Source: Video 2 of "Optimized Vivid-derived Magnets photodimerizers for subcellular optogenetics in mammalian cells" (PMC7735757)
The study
The authors engineer variants of Magnets, a pair of small light-sensitive protein modules derived from the fungal photoreceptor Vivid and designed to bind each other under blue light. They test the variants, called eMags, in living mammalian cells.

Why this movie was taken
It tests the pair with a bait on an organelle other than mitochondria. A COS7 cell co-expresses ER-EGFP-eMagA, a bait anchored on the cytoplasmic face of the endoplasmic reticulum, and eMagB-TagRFP-T, a soluble cytosolic prey. The single greyscale panel, labelled eMagB-TagRFP-T, shows the prey; the bait is not shown in the frames seen. The whole cell is illuminated with blue light (for this figure, 200 ms pulses at 0.5 Hz); when the light goes on and off in the movie is not stated. Confocal imaging at 37°C. The printed clock runs from 0 to 90 s, probably about 2 s per distinct frame. Scale bar 2 µm.

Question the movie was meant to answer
Does the distribution of the prey in the cell change with blue-light illumination, and if so, how, how fast, and is any change lasting?

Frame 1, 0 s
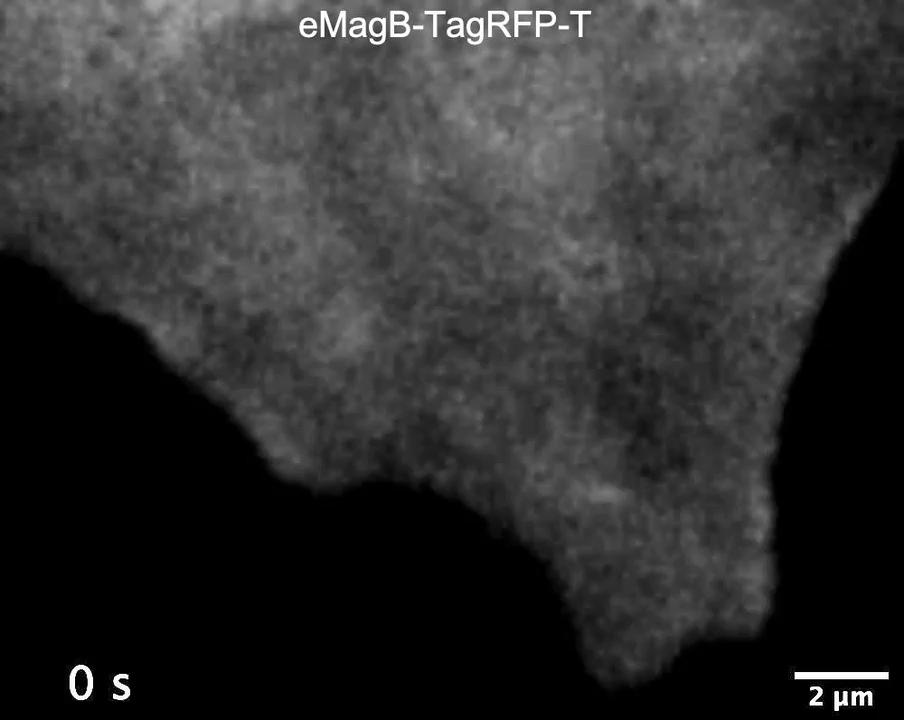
The system is a two-part light switch built into a COS7 cell. eMagA is anchored on the cytosolic face of the endoplasmic reticulum (ER), the continuous network of membrane sheets and tubules that, in COS7 cells, spreads through the thin periphery. Its partner, eMagB-TagRFP-T, is soluble and is the only component visible here. Both derive from Vivid, whose flavin, on absorbing blue light, forms a bond with a nearby cysteine and reshapes the N-terminal region into a dimerizing surface; in the dark that bond decays and the partners separate. Engineered complementary charges favour eMagA–eMagB pairing over self-pairing. Blue light should therefore let ER membranes capture prey that diffuses past, and the experiment asks how quickly this happens and whether it lasts.

At present the prey behaves as a free cytosolic protein: eMagB fills the lamella right up to the plasma membrane, including the narrow protrusion, with no reticular pattern. Broad brighter and dimmer areas probably reflect cell thickness and organelles that exclude cytosol, and the small bright streak near the protrusion is unexplained. The diffuse signal argues against substantial binding to the ER before activation, although weak dark binding could hide beneath the cytosolic pool.

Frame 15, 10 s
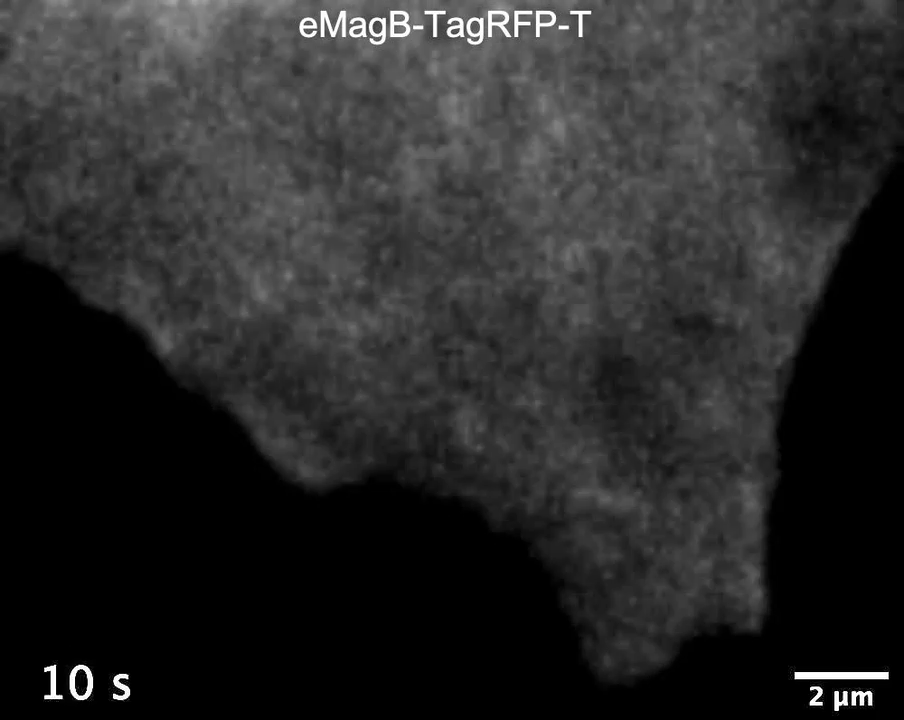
EMagB remains a freely diffusing cytosolic protein through these ten seconds: it still fills the lamella to its edge and into the protrusion, and no reticular pattern emerges. The mottling changes from frame to frame without building into tubules. Overall signal falls by about 14%, probably because imaging bleaches TagRFP-T or switches some of it off. A patch near the left margin loses about twice that fraction, so cytosol there is probably thinning or being displaced by an organelle. The streak near the protrusion persists faintly, so it is more likely a local structure than noise, but it shows no sign of spreading into a network.

A soluble protein of this size should cross the micrometre or so between ER tubules in well under a second, so diffusion would hardly delay capture. The likeliest reading is therefore that blue light is still off and the bait is in its dark, non-binding state. The light used to excite TagRFP-T, too long in wavelength for Vivid's flavin to absorb appreciably, is evidently not triggering visible recruitment, so the diffuse distribution is a stable baseline even though its brightness is not.

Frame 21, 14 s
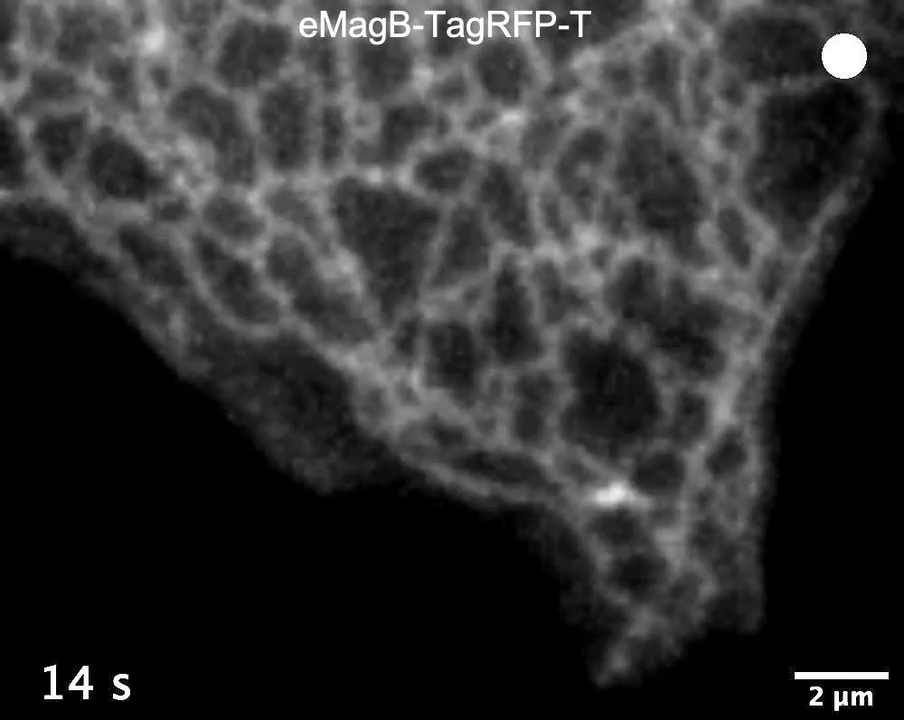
Blue light has evidently switched the pair on, and the ER is now capturing the prey. eMagB is still diffuse at 12 s, but by 14 s it outlines tubules and junctions across the whole lamella, as a disc that probably marks illumination appears. An ER network could not be built in two seconds, so the prey must be decorating membrane that was already there. Photon absorption, the conformational switch, diffusion and a large part of the binding together fit within one frame interval, too fast to resolve here.

The cytosol between tubules has dimmed, and the ER-poor margin has lost about a third of its signal, which points to redistribution of eMagB rather than EGFP bleed-through alone. Total signal in the lamella nevertheless rises by about 14%, so something else contributes: prey drawn in from thicker cytoplasm, or brighter TagRFP-T under blue light, are both possible. A faint signal remains in the gaps and margin, so some prey is still unbound.

The brightest patch lies at about the site of the earlier streak, which may therefore have been a bait-rich or dense ER site with slight dark binding, though this is a guess.

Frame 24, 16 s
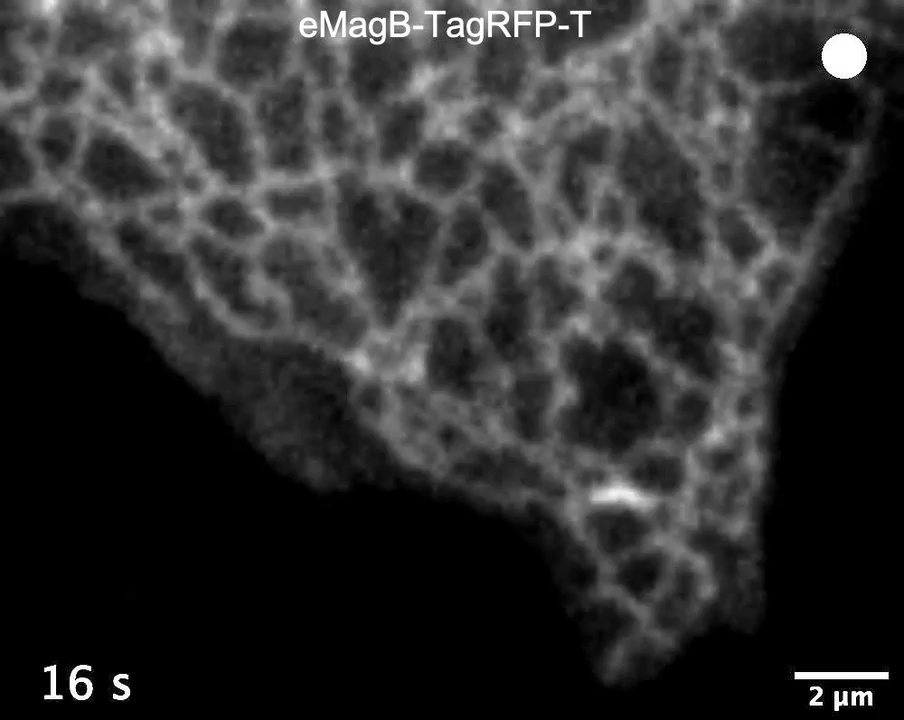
The ER now holds its captured prey, and probably still gains a little more. eMagB remains on tubules and junctions throughout the lamella; the gaps between them dim slightly further and network contrast rises by roughly a tenth, while the ER-poor margin is unchanged. Most recruitment therefore fell within the first frame of capture, with a smaller gain following, although moving membrane adds uncertainty. The remaining haze is probably unbound prey plus out-of-focus light.

With the prey acting as an ER marker, the network can be seen remodelling. Polygons change shape, a short stub projects into the large triangular gap, membrane gathers at that gap's lower tip, and fine strands appear in the large gap near the right margin. COS7 ER normally does this through motor-driven tubule growth along microtubules, fusion, and tension-driven sliding of junctions (PMC11494354), so eMagB coating evidently does not freeze it.

The brightest patch is now a curved band along a gap's edge, consistent with an ER element, but why it is so prey-rich remains unclear.

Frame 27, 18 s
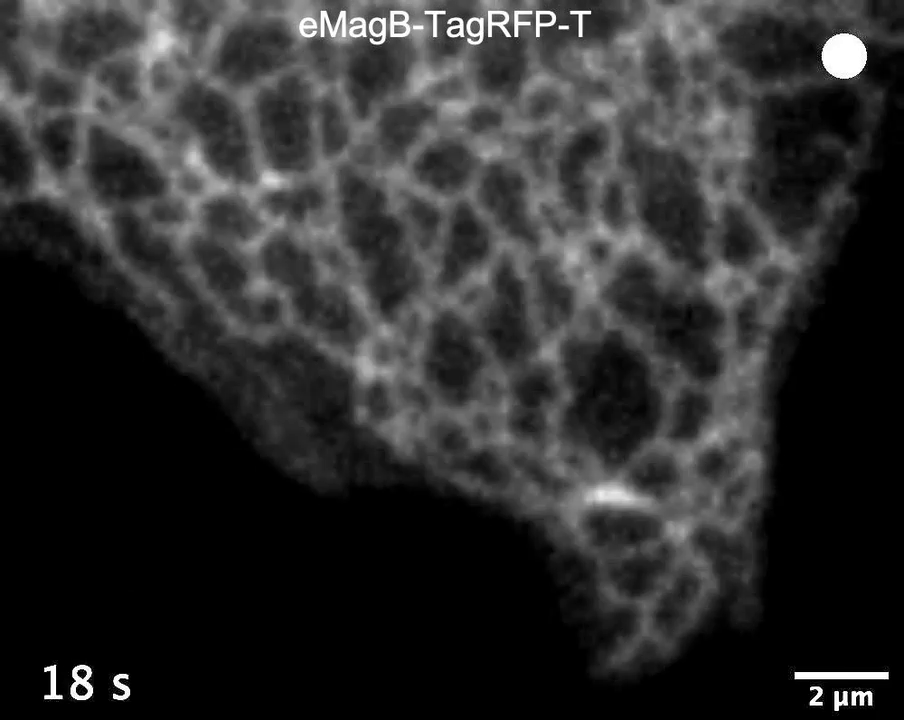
The ER keeps its captured eMagB while its own network continues to rearrange. Prey still outlines the tubules and junctions while the illumination mark stays on, with no obvious jump in network brightness, which supports a near-plateau. The ER-poor margin looks slightly dimmer, so a little more free prey may have been drawn in, but that difference is close to frame-to-frame variation. If pulses arrive every 2 s, as in the figure, they would renew activated Magnets faster than they revert, so steady binding can hide turnover of individual pairs.

The large triangular gap that held the stub is now narrower, with a small separate polygon beside it. The stub probably lengthened and fused with the opposite membrane, although sideways sliding of a tubule could look similar at this frame rate. The prey-rich band stays at the same junctional site while the polygon beneath it widens, which argues for a persistent ER-associated structure that flexes with its neighbours.

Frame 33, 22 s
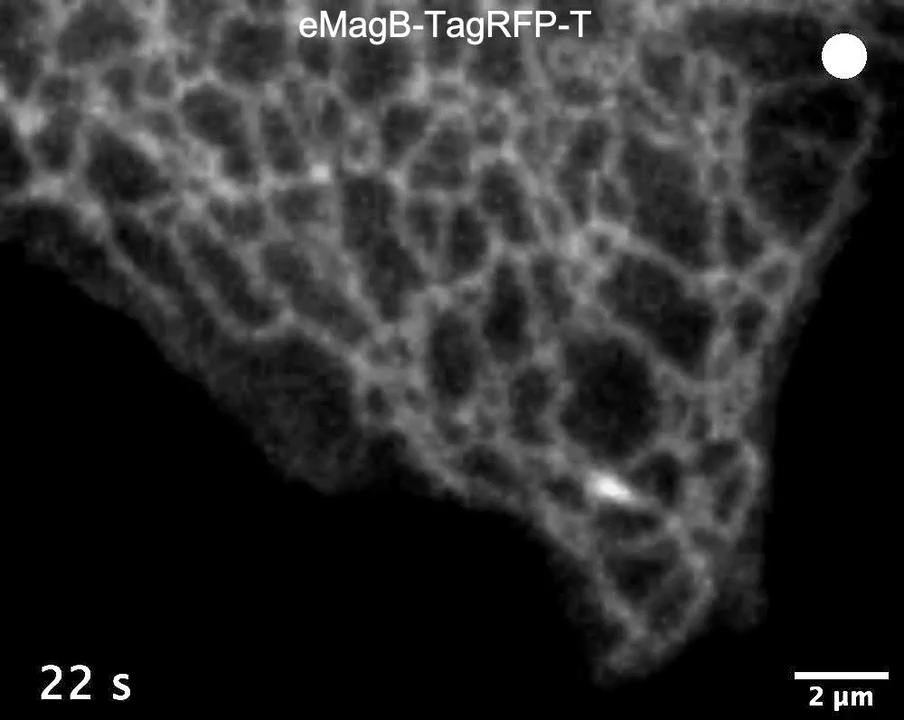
The ER keeps its eMagB coat under what appears to be continued illumination, and the network beneath goes on remodelling. Contrast between tubules and gaps has levelled off, which supports a binding plateau: pairs that fall apart are probably replaced about as fast as they are lost. The ER-poor left margin, however, loses about a quarter of its signal between 18 and 22 s. Some free prey may still be drawn in, but one patch there was already dimming before the light came on, so local loss of cytosol probably contributes.

Near the left margin, a small ring of ER beside a polygon has disappeared by 20 s, leaving one longer polygon that persists at 22 s. In the protrusion, small polygons give way to a larger opening. Tubules there probably retracted or slid together, though movement out of focus could also hide them. The fine strand in the large gap near the right margin is missing at 20 s and visible again at 22 s, so it may be dipping through the focal plane.

The prey-rich band shortens and tilts but stays at its junction. Bait on continuous membrane should spread by diffusion, so this persistence suggests locally dense membrane or retained bait.

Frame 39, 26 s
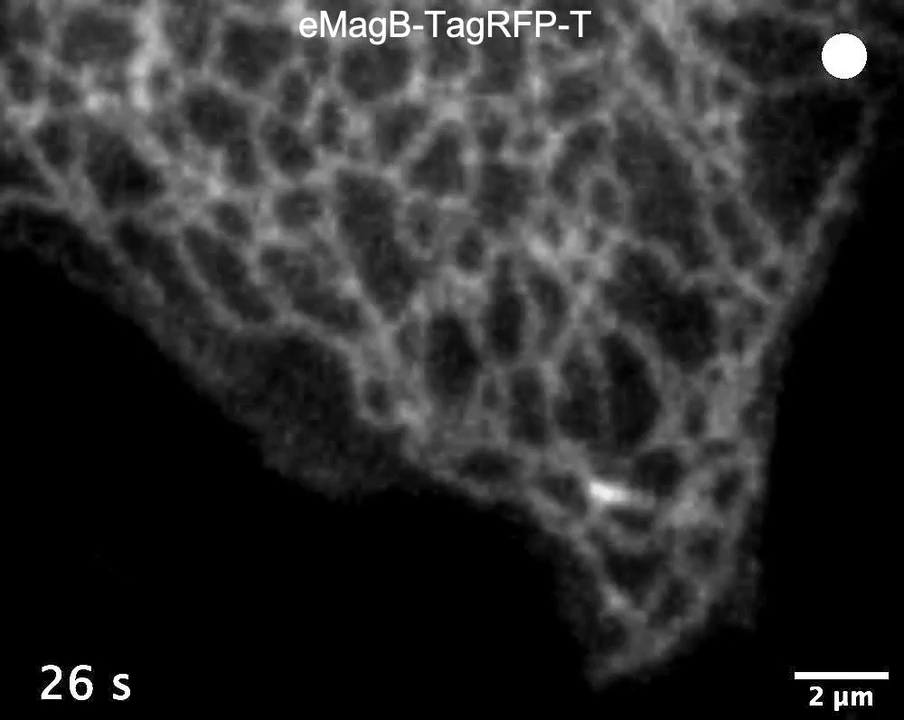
The ER keeps its eMagB coat while its tubules continue to reorganise. Neither the network nor the ER-poor margin changes beyond frame-to-frame variation, so capture still looks balanced against loss; because the light appears to remain on, this says nothing yet about how long binding would last without it.

The clearest remodelling is in the large rounded gap above the prey-rich band. It is still open at 24 s, with membrane thickened along its left side, but by 26 s a thin tubule crosses it and leaves two compartments. A tubule probably slid or split away from that thickened side, although growth across the gap and fusion could give the same result within 2 s. In the protrusion, the larger opening is subdivided again by 24 s, so the earlier loss of polygons was short-lived. Near the right margin, long straight tubules now run obliquely toward the edge, perhaps along microtubules.

The prey-rich band swings toward one tubule but stays anchored at its junction, again favouring a persistent local structure.

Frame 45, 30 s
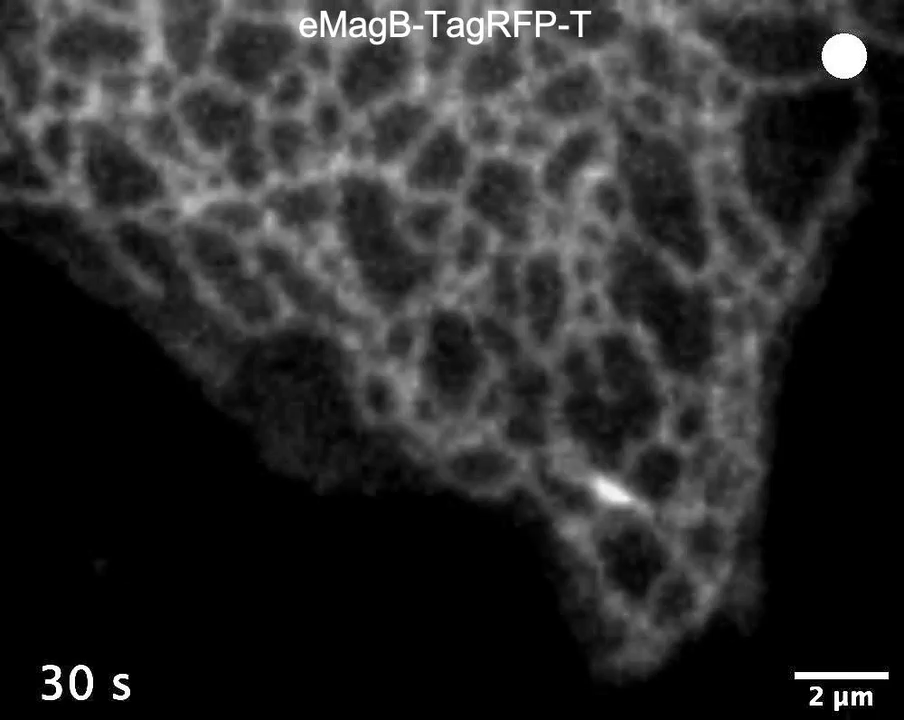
The ER keeps its eMagB coat through 30 s, with no change in network contrast beyond frame-to-frame variation. With the light apparently still on, about 16 s of steady capture supports a maintained binding balance, but reversibility remains untested. The ER-poor left margin drifts down by a further fifth or so, again either slow depletion of free prey or thinning cytosol.

The membrane beneath continues to turn over. The thin tubule that had divided the rounded gap above the prey-rich band still crosses it at 28 s; by 30 s the crossing is broken and only a short, hooked stub projects into the reopened gap. The tubule probably lost its far attachment and withdrew, or part of it left the focal plane; mid-tubule rupture is less likely, since it was not seen in a study of COS7 ER dynamics, whereas withdrawal of newly grown tubules was (PMC11494354). In the protrusion, the ER strand separating two openings below the band is lost by 30 s, leaving one rounder polygon, probably by similar retraction or by sliding into a neighbouring tubule.

The prey-rich band tilts into line with an oblique tubule but stays at its site, which fits an ER-attached structure pulled along as its neighbours rearrange.

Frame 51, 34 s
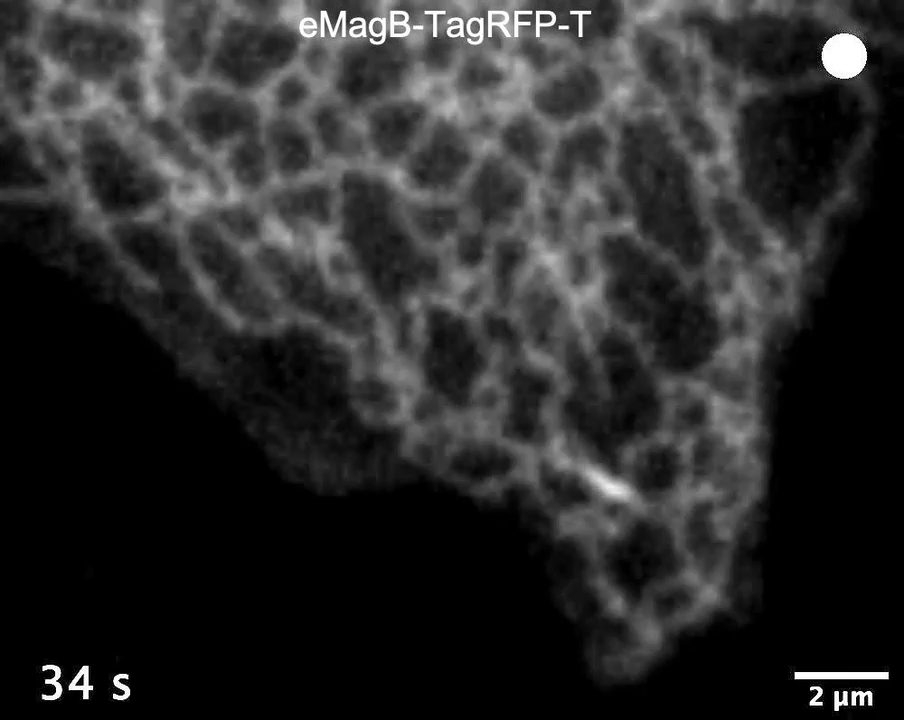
The ER keeps its eMagB coat through 34 s, with no change in network contrast beyond frame-to-frame variation, so about 20 s of apparent illumination has produced no visible loss of prey from the membrane. The ER-poor left margin stays near its new low level, well below where it stood early in capture.

The membrane underneath is rearranging most in the central lamella. At 32 s, two polygons there become hazy and broad prey-coated patches appear beside them; by 34 s, one polygon is sharply bounded again but narrower, and oblique strands replace much of the patches. Tubules probably bunched or formed a small sheet, then separated again, though membrane passing through the focal plane could look similar. One oblique strand now reaches into the rounded gap above the prey-rich band, from which the earlier stub had largely disappeared at 32 s, so that gap may be dividing again.

The prey-rich band lengthens from about 1.0 to 1.4 µm at 32 s and shortens again by 34 s, at almost constant brightness and at the same junction. This fits a structure that flexes or tilts with its neighbours rather than one gaining or losing prey.

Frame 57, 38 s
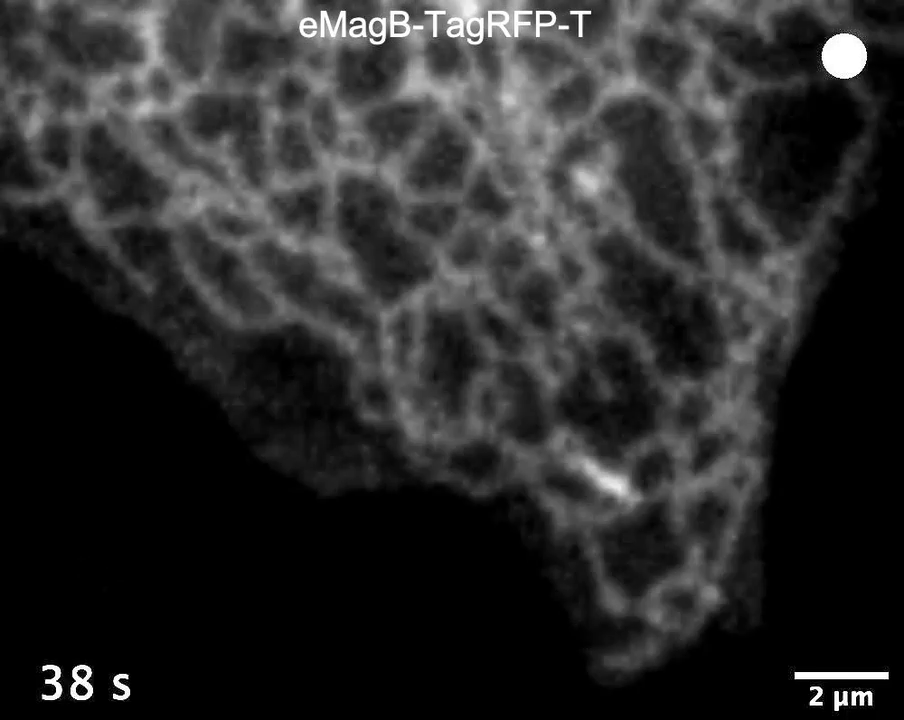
The ER still holds its eMagB coat under apparently continuing illumination: network contrast does not change beyond frame-to-frame variation, extending steady capture to about 24 s. The ER-poor left margin is lower still, at less than half its level in the first frame of capture. Because the coat gains no matching contrast, most of this late dimming probably reflects less cytosol there rather than further recruitment.

The membrane beneath rearranges most beside the elongated gap in the upper lamella. At 36 s a hooked tubule projects into a small polygon there; by 38 s a compact prey-rich spot occupies that place, and nearby polygons are smaller and hazier. The tubule probably folded or bunched with its neighbours, packing more bait-bearing membrane into one focal spot, although a tubule turning to run vertically would look similar. In the rounded gap above the prey-rich band, the strand that seemed about to divide it is only a short stub at 38 s, so no lasting crossing formed.

The band keeps its place, tilt and brightness. The new spot shows that ER rearrangement alone can create bright patches, but the band's longer persistence remains unexplained.

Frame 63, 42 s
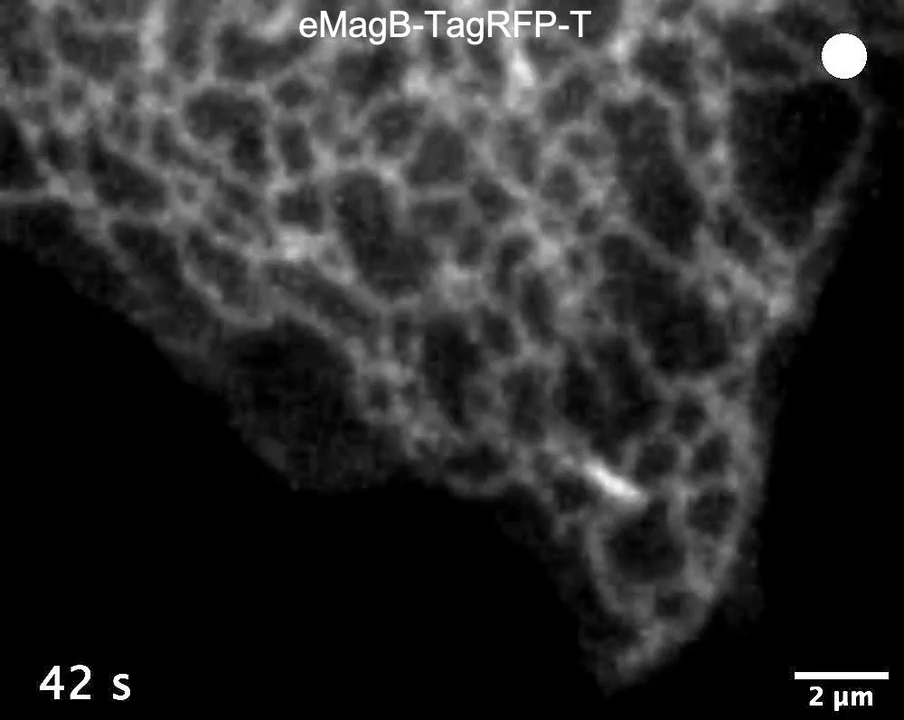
The ER still holds its eMagB coat with the light apparently on: network and ER-poor margin stay within frame-to-frame variation, extending steady capture to about 28 s.

Local membrane density, by contrast, keeps shifting. The compact prey-rich spot beside the elongated gap is still bright at 40 s but gone by 42 s, when small, sharply outlined polygons occupy its place. Bunched tubules have probably spread out again, though a tubule leaving the focal plane would look similar. Meanwhile a patch between polygons in the left-central lamella builds through 40 s and brightens into a spot by 42 s, and hazy membrane thickens at the lower end of the large central gap. With overall coating steady, these spots probably report where ER gathers, such as small sheets or crowded junctions, rather than new binding.

The original prey-rich band keeps its place and tilt. It has now outlasted a spot that came and went within seconds, which argues against simple transient bunching as its cause.

